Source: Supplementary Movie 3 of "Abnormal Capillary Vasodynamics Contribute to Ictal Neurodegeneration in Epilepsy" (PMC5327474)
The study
The authors image blood flow in hippocampal capillaries of living epileptic mice (Kv1.1 knockout or kainic-acid treated) and non-epileptic controls, through a thin fibre-optic bundle placed in the brain and coupled to a confocal microscope. They ask how capillary flow behaves in each group and whether mural cells (contractile cells on the vessel wall) affect it.

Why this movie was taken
It is the wild-type example of two-colour imaging of vessels and mural cells. Green is blood serum, filled with 2MD fluorescein dextran. Red is mural cells, labelled by tail-vein injection of 10 kD Alexa Fluor 647 dextran 1-6 days earlier. It is a single view of a hippocampal capillary, recorded at 11.7 Hz; no clock or scale bar is visible in the two frames seen. The playback file repeats frames, so its speed may differ from real time. Whether the mouse was awake, and whether it was one later given kainic acid, is not stated for this movie. The vertical green line at the right is not explained.

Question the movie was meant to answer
Does the green signal in the capillary change over time, and if so, where relative to the red-labelled mural cells?

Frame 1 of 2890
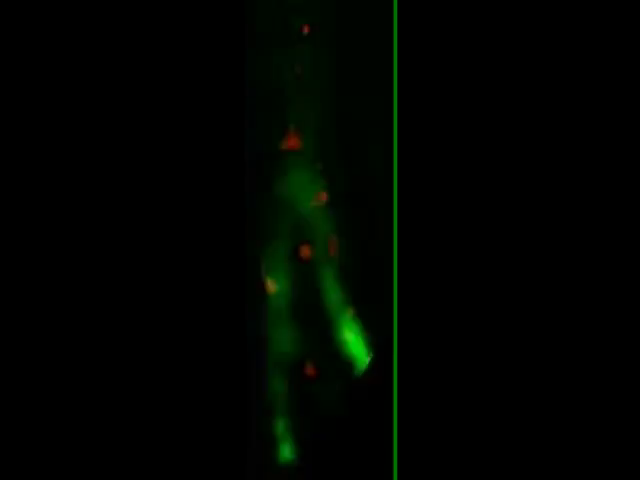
A forked hippocampal capillary is carrying plasma, and its mural cells sit along or close to the wall. The 2MD fluorescein dextran is too large to cross a healthy capillary wall readily, so it marks the plasma inside the lumen. Red cells exclude it and would pass as dark gaps, delivering oxygen to nearby neurons. The Alexa 647 dextran given days earlier has probably cleared from the blood and remains in cells that took it up, seen as compact, separate bodies. These are read as mural cells, although perivascular macrophages can also take up dextran. In other preparations, mural cells narrow the lumen through actomyosin contraction, and a small narrowing can slow or stop red cells. The movie asks whether plasma signal changes over time, and whether it does so beside these cells in a wild-type animal.

At this moment both branches contain plasma. Labelled bodies lie near the fork and along both branches, while others lie off the visible lumen, perhaps on dimmer or out-of-focus vessels. Serum signal is strongest at the far end of the shorter branch and fainter at the fork; this could reflect plasma content, lumen width or focal depth. One frame cannot show flow, its direction or a constriction, so this is the baseline.

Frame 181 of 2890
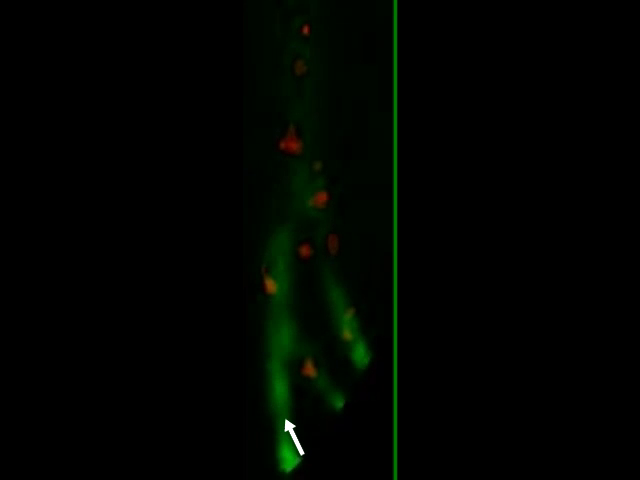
Flow in the shorter branch slows nearly to a halt while the longer branch keeps flowing. Passing red cells exclude the dextran, so a flowing capillary flickers. From about frame 125 that flicker weakens in the shorter branch, and its upper stretch, beside the entrance cell and the elongated cell below it, fades smoothly to about a third of its plasma signal. Its lower stretch fades too, and by now the fork has dimmed. A blocked or narrowed path would trap plasma like this, leaving its dye to bleach or drain; one held train of red cells is another possibility. The longer branch meanwhile fades and refills at its far end again and again, so dye loss or a whole-field focus change cannot explain its sister.

A third, thinner segment also carries plasma intermittently, ending beside a labelled body. That corrects my baseline: this cell is not away from all vessels, but probably sits on this small capillary's wall.

The emptying stretch does lie beside two labelled cells, so mural narrowing there is possible, but neither cell moves or clearly changes shape, and the gap runs well past both. The added arrow singles out the longer branch, where no lasting gap has formed.

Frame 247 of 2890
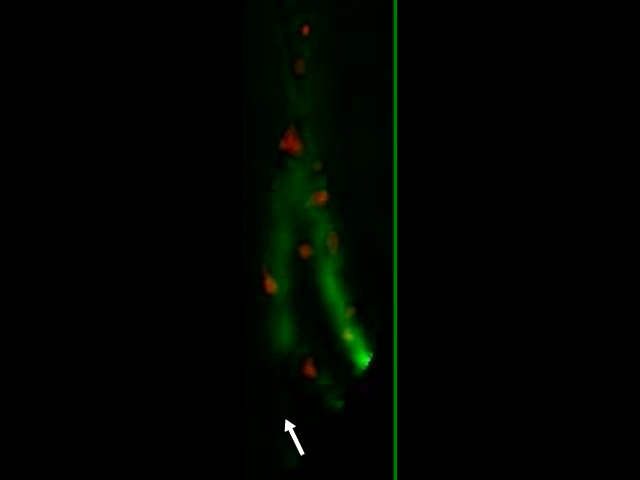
A plasma-free train of blood cells runs into the longer branch and seems to lodge there, closing its far stretch, which the arrow marks. The fork darkens first, then the upper branch while plasma below is still bright; by the next sampled moment the upper branch is refilling and the far stretch has emptied. It stays empty from just beyond where the thin segment appears to join. Plasma caught at the tip fades smoothly without flicker, as trapped, bleaching or slowly draining plasma would, so flow there has probably stopped. The thin segment empties at the same step and later regains faint plasma.

The shorter branch restarts as its sister closes: its plasma-poor stretch slides to the far end over about 25 movie frames while plasma refills behind it from the fork. Both sequences show flow away from the trunk. Pressure redirected by the closure may have freed it.

Opposite changes in the two branches argue against dye loss or a whole-field focus shift. A white cell or red-cell plug arriving from upstream fits the order better than a narrowing that begins on the spot. The labelled cell by the junction keeps its place and shape; in mouse models of Alzheimer's disease, leukocytes stall where pericytes narrow capillaries [PMC11537984], so the two causes could combine.

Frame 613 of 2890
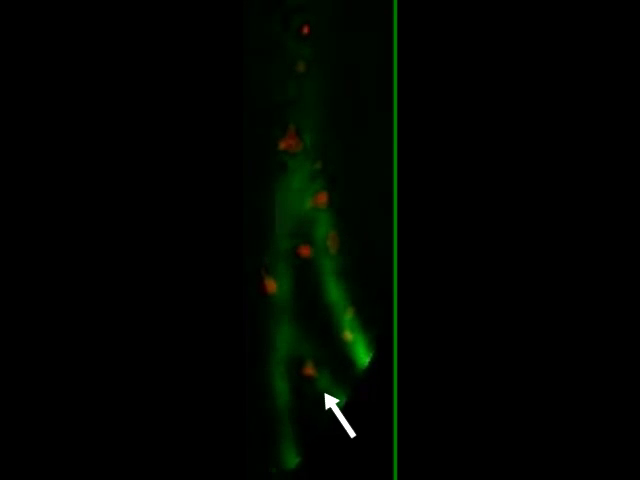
The longer branch reopens slowly, so its blockage was reversible. For most of the interval its far stretch stays empty. Plasma then creeps beyond the junction, reaches the tip at about frame 585, and holds a steady level without the flicker of passing red cells. That suggests a plug shifting or leaking, with slow flow behind it, and flow not yet fully restored. The advance from junction to tip again points away from the trunk.

The thin segment remains a working outlet throughout. It fills and empties between sampled moments in the same way while its neighbour is closed and while it refills, as expected when individual red cells pass through a very narrow vessel. The outlets therefore do not exchange flow in turn.

The shorter branch remains supplied and flickers strongly, which argues against dye loss or a whole-field focus change.

The junction cell's label overlaps plasma signal when the thin segment fills, supporting a position on its wall. The cell neither moves nor clearly changes shape. It could have held the far stretch narrow and then relaxed, but a lodged cell creeping through would look the same.

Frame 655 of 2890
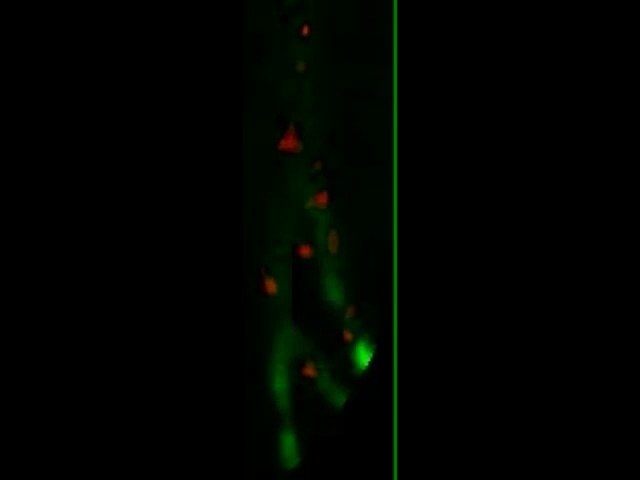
Full flow returns to the longer branch, and then plasma breaks into separate pockets across the network. At about frame 626 the far stretch changes from a steady level to the strong flicker of passing red cells, completing the reopening. The thin segment also keeps flickering between full and empty, finally filling from near the cell to its tip, so both outlets run together.

The larger change comes abruptly at the end. The shorter branch loses most of its plasma, leaving a bright pocket at its far end beyond a gap beside two labelled cells, while the fork and upper longer branch dim. Dimming on both sides of the fork suggests a shared cause, probably more red cells arriving from the trunk. The longer branch also nearly breaks near its tip, where no labelled cell is visible, so mural constriction is not needed for every gap. Constriction at the shorter branch remains possible, though its cells show no clear shape change. The arrow disappears at the same step, and image compression sharpens the gaps there.

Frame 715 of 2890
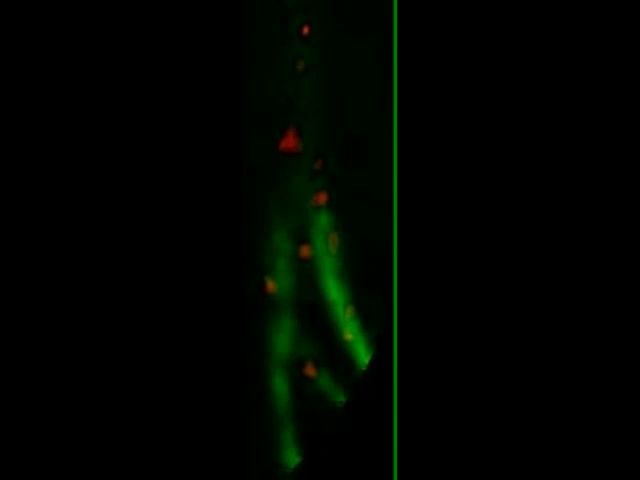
Plasma returns to the shorter branch almost at once, so the gap beside its two labelled cells was transient. By the next sampled moment the branch is continuous again, and both cells' labels overlap the plasma signal, which supports a position on or against its wall. Neither cell moves or clearly changes shape, and no narrowing persists beside them. A gap that spans both branches and then refills fits a passing cluster of dextran-excluding red cells better than constriction by these two cells. Speed alone cannot decide it: contractile pericytes usually act over about a second to many seconds [PMC10280497], but blocked capillaries in this study's mutant mice can open abruptly. The straight-edged dark patch beside the fork at the earlier moment suggests compression exaggerated that gap.

The plasma content then keeps varying. The longer branch's tip brightens sharply and fades, while the shorter branch shifts from being brightest at its far end to nearly even filling. The thin segment keeps flickering. Finally the fork dims while both branches are well filled, so the fork and branches need not change together, as my shared-cause reading implied. Red cells may now occupy the fork, with the branches still to follow.

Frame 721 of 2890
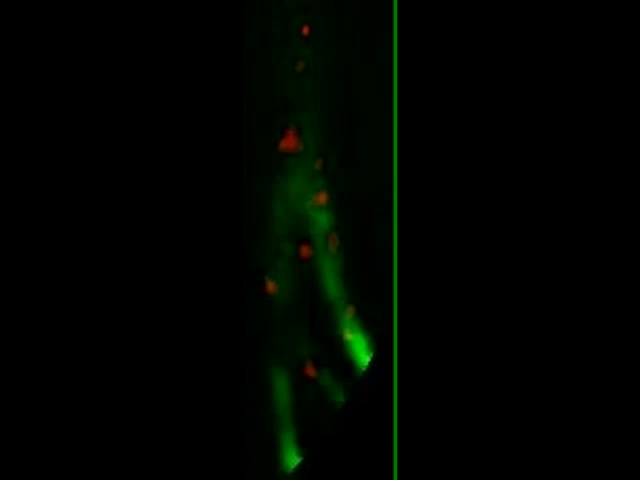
Plasma is being replaced, probably by red cells, in the upper parts of both branches while it persists at their far ends. Within a few movie frames, the longer branch dims from below the fork to about the junction. The shorter branch dims along its upper and middle length but brightens beyond its two labelled cells. The thin segment also fades, while the fork regains faint plasma.

The fork was plasma-poor just before, so a red-cell-rich stretch may have moved from there into both branches, with plasma following. That would fit flow away from the trunk and partly restores the shared-cause idea I had set aside, but cells can travel far between samples, so direction remains tentative.

The bright pocket recurs beyond the same two cells, keeping a local effect possible. Yet the dimming extends well above them, and neither cell clearly moves or changes shape. The longer branch's abrupt, straight edge is probably sharpened by compression, so it does not locate a constriction.

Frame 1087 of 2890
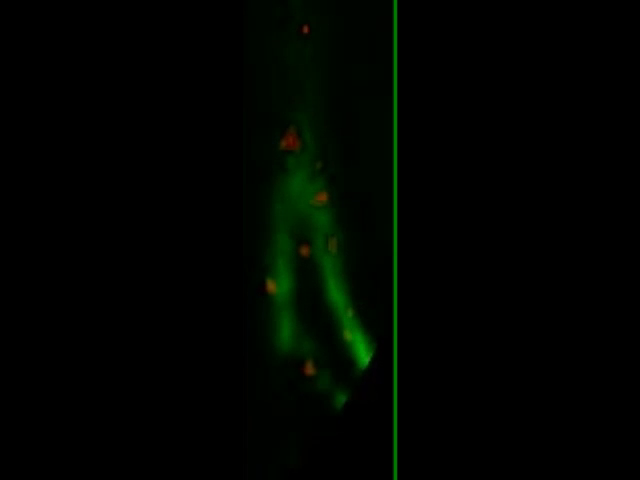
The train of blood cells just seen in the upper longer branch moves on and the far stretch closes again, at nearly the same place as before. By the next sampled moment the upper branch has refilled to near the junction, the far stretch is empty, and a remnant at the tip fades smoothly without flicker, as stagnant plasma would. The order repeats the first closure: fork dark, then upper branch, then a lasting gap beyond the junction. A plug carried in from the trunk is therefore the likeliest trigger, and flow away from the trunk is well supported.

The thin segment first empties too, then recovers and keeps flickering while the far stretch remains empty. The upper branch also flickers, so the thin segment is probably now its outlet.

Recurrence at one site suggests something there that catches cells: a tight branch point, a slightly narrowed lumen, or an adherent white cell. The junction cell is well placed to narrow the far outlet but shows no clear shape change.

In the shorter branch, the bright pocket beyond its two cells comes and goes without lasting blockage. Several mural-cell labels dim, perhaps from bleaching or focus, so this does not show contraction.

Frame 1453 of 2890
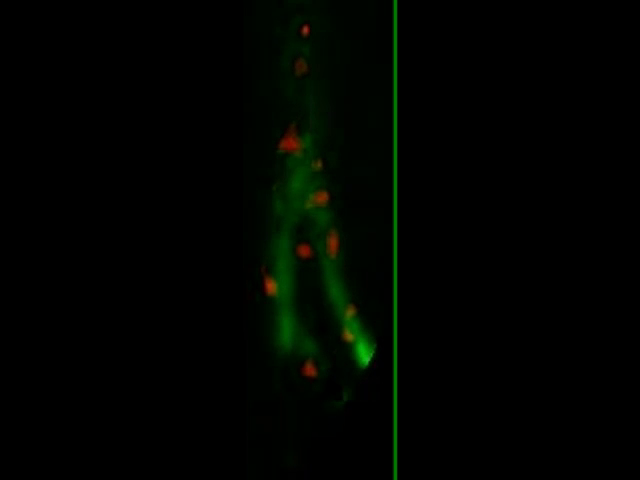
The longer branch's far stretch stays closed to plasma throughout, while plasma still reaches its upper part and, intermittently, the thin segment. Early on, the longer branch nearly empties as the shorter branch fills brightly past its two cells. Plasma then returns to the longer branch and to the thin segment, both branches dim together, and both partly refill. By the end the thin segment has almost emptied, though plasma still reaches from the longer branch toward the junction cell. Probably, red cells divide unevenly at the fork while a separate, longer-lasting resistance persists near the junction: sustained narrowing or a lodged blood cell.

Mural-cell labels brighten gradually, and a faint body beside the trunk reappears. Because bleached dye would not recover, this favours focus change over the bleaching I suggested, and the cells' apparent enlargement is not evidence of swelling or relaxation. The far stretch remains empty as labels recover, so focus alone is an unlikely explanation, but the junction cell shows no clear contraction.

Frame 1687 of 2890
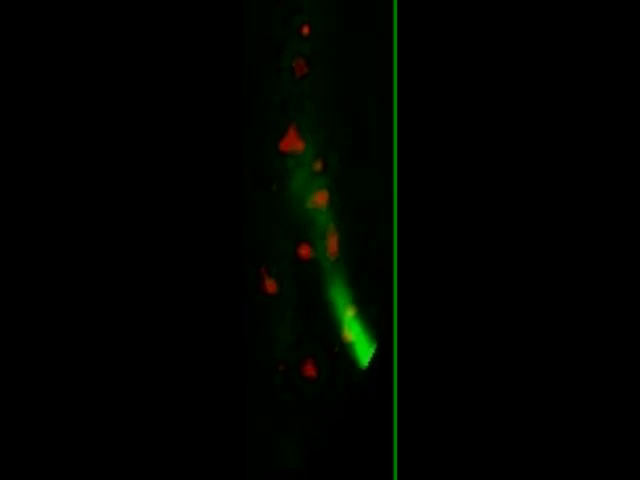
The longer branch loses its last outlet and its flow stops. At first the shorter branch is the sluggish one: dimmer and almost without flicker. The thin segment fills a last time and is empty from about frame 1481. Almost at once the upper longer branch, until then flickering strongly, stops flickering. It then fades smoothly along its whole length, falling by about two thirds in some 70 to 80 movie frames, without the visible column narrowing. With the far stretch already closed, the thin segment was probably its only exit, so this looks like trapped plasma whose dye bleaches or slowly drains. Red cells packing in would more likely give moving or stepwise gaps, though a lumen narrowing below the resolution could also dim smoothly.

The shorter branch regains bright, fluctuating plasma by about frame 1496, just after its sister stops, as it did at the first closure. That supports diversion: shutting one path probably raises the pressure driving the other. Only at the end do its upper part and the fork dim, probably as red cells enter.

Mural-cell labels beside the emptied branch stay visible and in place, so focus loss alone is unlikely, and none clearly contracts.

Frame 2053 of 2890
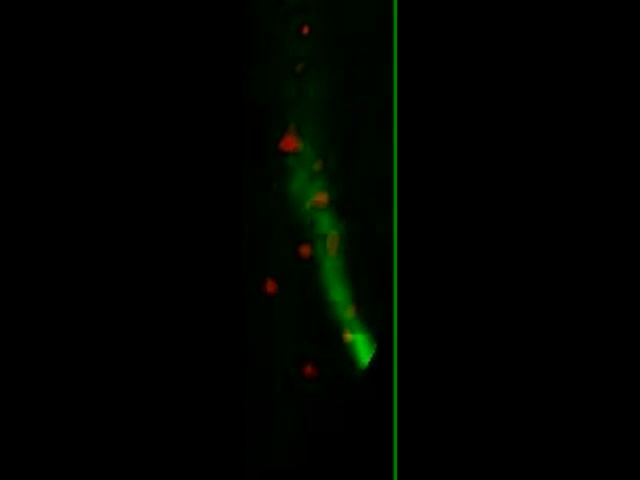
The longer branch stays closed to plasma along its whole length, and the thin segment stays empty, while the shorter branch remains the working plasma route. Supply reaches the fork without entering the longer branch, as expected if its outlets are shut and what it holds is not moving.

A small labelled body shows for part of the interval on the closed longer branch, just beyond the junction, where plasma stopped in both far-stretch closures, and it fades again before the end. It could be a mural cell at the blockage site, too faint or out of focus before; most other labels are also bright then and fade later, so its coming and going does not show contraction.

The shorter branch loses most of its plasma along its whole length once, near frame 1841, and is full again at the next sampled moment, which fits a passing train of red cells. An apparent loss only beyond its two lower cells, shortly before, has square edges and is mostly compression. A fine process briefly shows on the lower cell, and faint strands link neighbouring cells along this wall, as pericyte processes might. None of the bodies contracts.

Labels later fade unevenly, notably beside the trunk, and a process on one cell beside the emptied branch disappears, so focus drift limits any claim about mural shape.

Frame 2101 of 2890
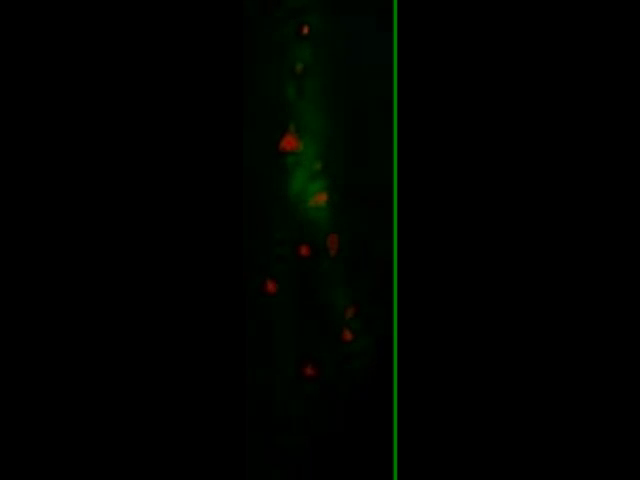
A plasma-free train, probably densely packed red cells, sweeps down the shorter branch, the last working plasma route, so both outlets beyond the fork are now almost plasma-free. The branch had been full and bright. At the preceding sampled moment the fork and upper branch are already dark while the far end is still bright. By now the far end has emptied, and the fork and trunk have regained plasma behind it. The gap therefore enters from the fork and moves to the tip, which supports flow away from the trunk and argues against a block beginning at the branch's entrance.

The returning plasma stops just below the labelled entrance cell. That cell is well placed to narrow the lumen, but neither it nor the lower cells move or clearly contract, and the darkening of the fork upstream of it is not explained by constriction there.

The longer branch does not fill in exchange, so simple diversion between sisters cannot explain this loss. Plasma at the fork and labels visible in place rule out dye loss and make focus loss unlikely.

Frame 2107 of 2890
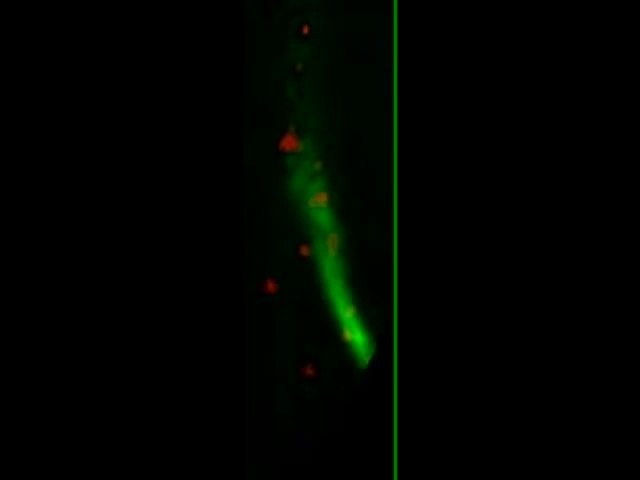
Plasma refills the shorter branch almost at once, making this loss a brief interruption, unlike the lasting closure next door. By the next sampled moment the branch is continuous from the fork past its two lower cells, brightest at its far end, and stays filled. The gap left by the far end as plasma followed from the fork, so a train of dextran-excluding red cells passing through is the best reading. The trunk dims as the branch fills, so a plasma-rich stretch has probably moved downstream, again in keeping with flow away from the trunk.

The two lower cells now overlap opposite sides of the plasma column, which shows no pinch beside either, and the entrance cell keeps its place without clear shape change. The longer branch and thin segment remain empty despite this renewed supply, so their closure, whether from narrowing or lodged blood cells, is separate and more persistent.

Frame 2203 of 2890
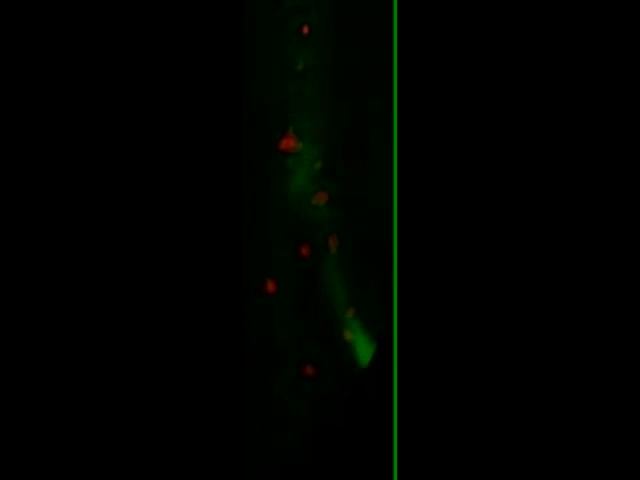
The shorter branch is still a working route, but its plasma supply comes in bursts, probably as red-cell-rich and plasma-rich stretches alternate through it. The branch dims along its whole length early on, far end included, then refills and stays continuous past its two lower cells for most of the interval. Plasma then drops sharply: faint signal remains at the fork and beyond the lower cells, with little between.

A plasma-poor stretch entering from the fork and pushing plasma ahead of it would leave that distal pocket, again fitting flow away from the trunk, though a deeper or narrower middle segment could look similar. The pocket is not simply a constantly bright spot, because it dimmed in the early loss.

The gap begins near the entrance cell and extends well above the lower pair, and none of these cells moves or clearly contracts. Repeated losses at this site keep local narrowing possible, but the earlier quick recovery favours passing red cells. The longer branch and thin segment stay closed to plasma even while their sister fills.

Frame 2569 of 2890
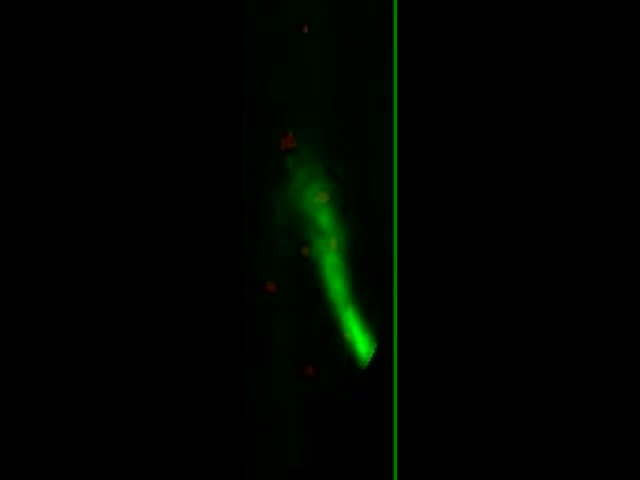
The shorter branch remains the working route and is well supplied most of the time, but plasma-free trains still pass through it. Near frame 2466 the fork and upper branch darken while the middle is still bright. At the next sampled moment the gap has reached the middle and far end with plasma following at the fork; a second gap fills the upper and middle branch right behind it, and by about frame 2481 the branch is full again. The movement from fork to tip again fits red-cell-rich stretches carried away from the trunk. The branch ends the interval bright and filled past its two lower cells, so no fixed narrowing remains there. A square dark patch at the far end just before these gaps is compression.

The longer branch and thin segment stay closed to plasma despite this strong supply. Only in the last few frames does faint plasma begin to edge from the fork into the mouth of the longer branch, perhaps the first sign that its contents are moving.

Mural-cell labels fade gradually, including on cells away from the plasma. Bleaching or a focus change could explain this. The bodies keep their places, and the fading prevents reading their apparent shrinkage as contraction.

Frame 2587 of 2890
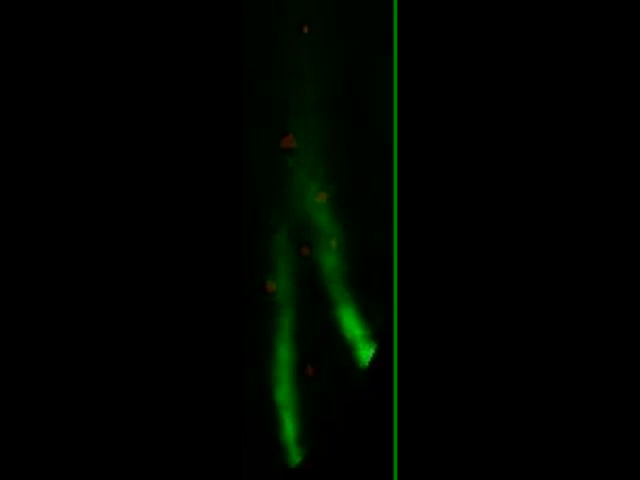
The longer branch's lasting closure ends abruptly, and plasma runs through it again from just below the fork to its tip. The shorter branch first dims along its length while plasma edges further into the mouth of the longer branch. Plasma then fills the upper longer branch, reaches its far end within a few movie frames and becomes brightest there as the upper part dims. This order again shows flow away from the trunk.

Such fast, full-length refilling, after trapped plasma had faded without moving, fits a lodged white cell or packed red cells breaking free at or beyond the junction. A mural cell could have released them by relaxing slightly; abrupt opening alone does not exclude this. The labelled cell against the upper longer branch neither moves nor changes shape, and no pinch appears beside it.

The shorter branch refills too, so its sister did not reopen at its expense. The thin segment shows no clear plasma, which corrects my treating the two closures as one resistance.

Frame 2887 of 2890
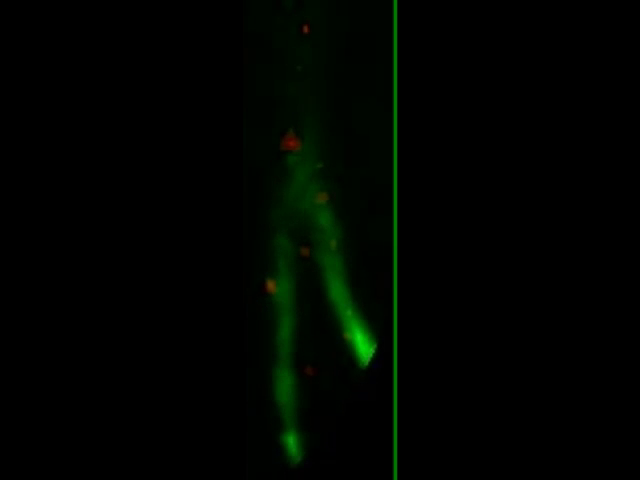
Both sister branches remain open to the end of the movie, so the longer branch's reopening was a lasting release rather than a brief leak. It flickers strongly to its tip throughout, showing that red cells pass again. Early on, near frame 2606, a plasma-free train comes down the trunk: trunk, fork and upper shorter branch darken while both lower branches stay bright. At the next sampled moment the gap has moved to the shorter branch's far end, and that branch then refills, while the longer branch stays supplied. The train evidently went mostly into one daughter, a visible case of uneven red-cell division at a fork. The thin segment regains no clear plasma, so its closure still looks separate.

Mural-cell labels brighten gradually, and a lower cell of the shorter branch reappears against the wall. This recovery favours focus change over bleaching, and the apparent enlargement of some cells is not evidence of relaxation.

Overall, this wild-type network shows brief plasma losses that travel from trunk to tip, and lasting reversible stoppages at one site. No labelled cell visibly contracted. Passing and lodged blood cells explain most of this; mural narrowing below this resolution remains possible.

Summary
A trunk feeds a forked hippocampal capillary network. Fluorescein dextran marks the plasma; red cells exclude it, so flowing vessels flicker. Labelled mural cells lie along or near the walls. Playback speed is uncertain, so I give times as movie frames.

Plasma-free gaps repeatedly move from the fork to the tips, so flow runs away from the trunk. The longer branch's far stretch closed at about 191, crept open between about 520 and 626, and closed again at about 726. Both closures followed the arrival of a plasma-free train from the fork. Its upper part kept flowing, probably through the thin segment, until that emptied at about 1481. The upper part then stopped flickering and faded smoothly, as trapped plasma would. The branch reopened abruptly at about 2581 and stayed open; the thin segment did not clearly recover.

The shorter branch slowed twice (about 125-210 and 1441-1490), each time resuming as its sister closed. Its other losses, for example at 655, 1231, 1841, 2101, 2201, 2471 and 2611, were brief.

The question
Yes, plasma signal changes over time, in opposite directions in neighbouring branches, which argues against dye loss or focus alone. Where depends on the event. The lasting closures begin just beyond the junction, near the junction cell and at a small labelled body visible there at about 1650-1950. The first slowing of the shorter branch empties a stretch beside two labelled cells. The brief gaps travel past labelled cells and are not tied to any one. Loss of flicker followed by smooth fading supports stopped flow in the closed branch. No cell clearly contracted; apparent size changes follow label brightness and probably focus. The authors' supplementary legend lists vasospasm and leukocyte blockages for this movie. The arriving trains fit blockage by blood cells, but white cells are not labelled here, and the movie shows proximity to mural cells rather than control by them.

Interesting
The longer branch closed twice at nearly the same place, each time as a plasma-free train arrived. A tight branch point, a partly contracted mural cell or an adherent white cell could catch cells there. I am fairly sure of the recurrence and sequence, unsure of the cause. In mouse models of Alzheimer's disease, leukocytes stall where pericytes narrow capillaries [PMC11537984]. Labelling leukocytes, with a pericyte reporter and lumen-diameter imaging, would separate these.

The shorter branch twice regained flow just as its sister lost an outlet (about 191 and 1490). Closing one path may raise the pressure that clears the other, or the timing may be coincidence; my confidence is moderate. Red-cell flux and velocity measured in the trunk and both branches would test it.

The thin segment stayed plasma-poor after the longer branch reopened, so their closures are probably separate. It could be stalled, filled with red cells, or slightly out of focus. Volume imaging with red-cell tracking would test this.

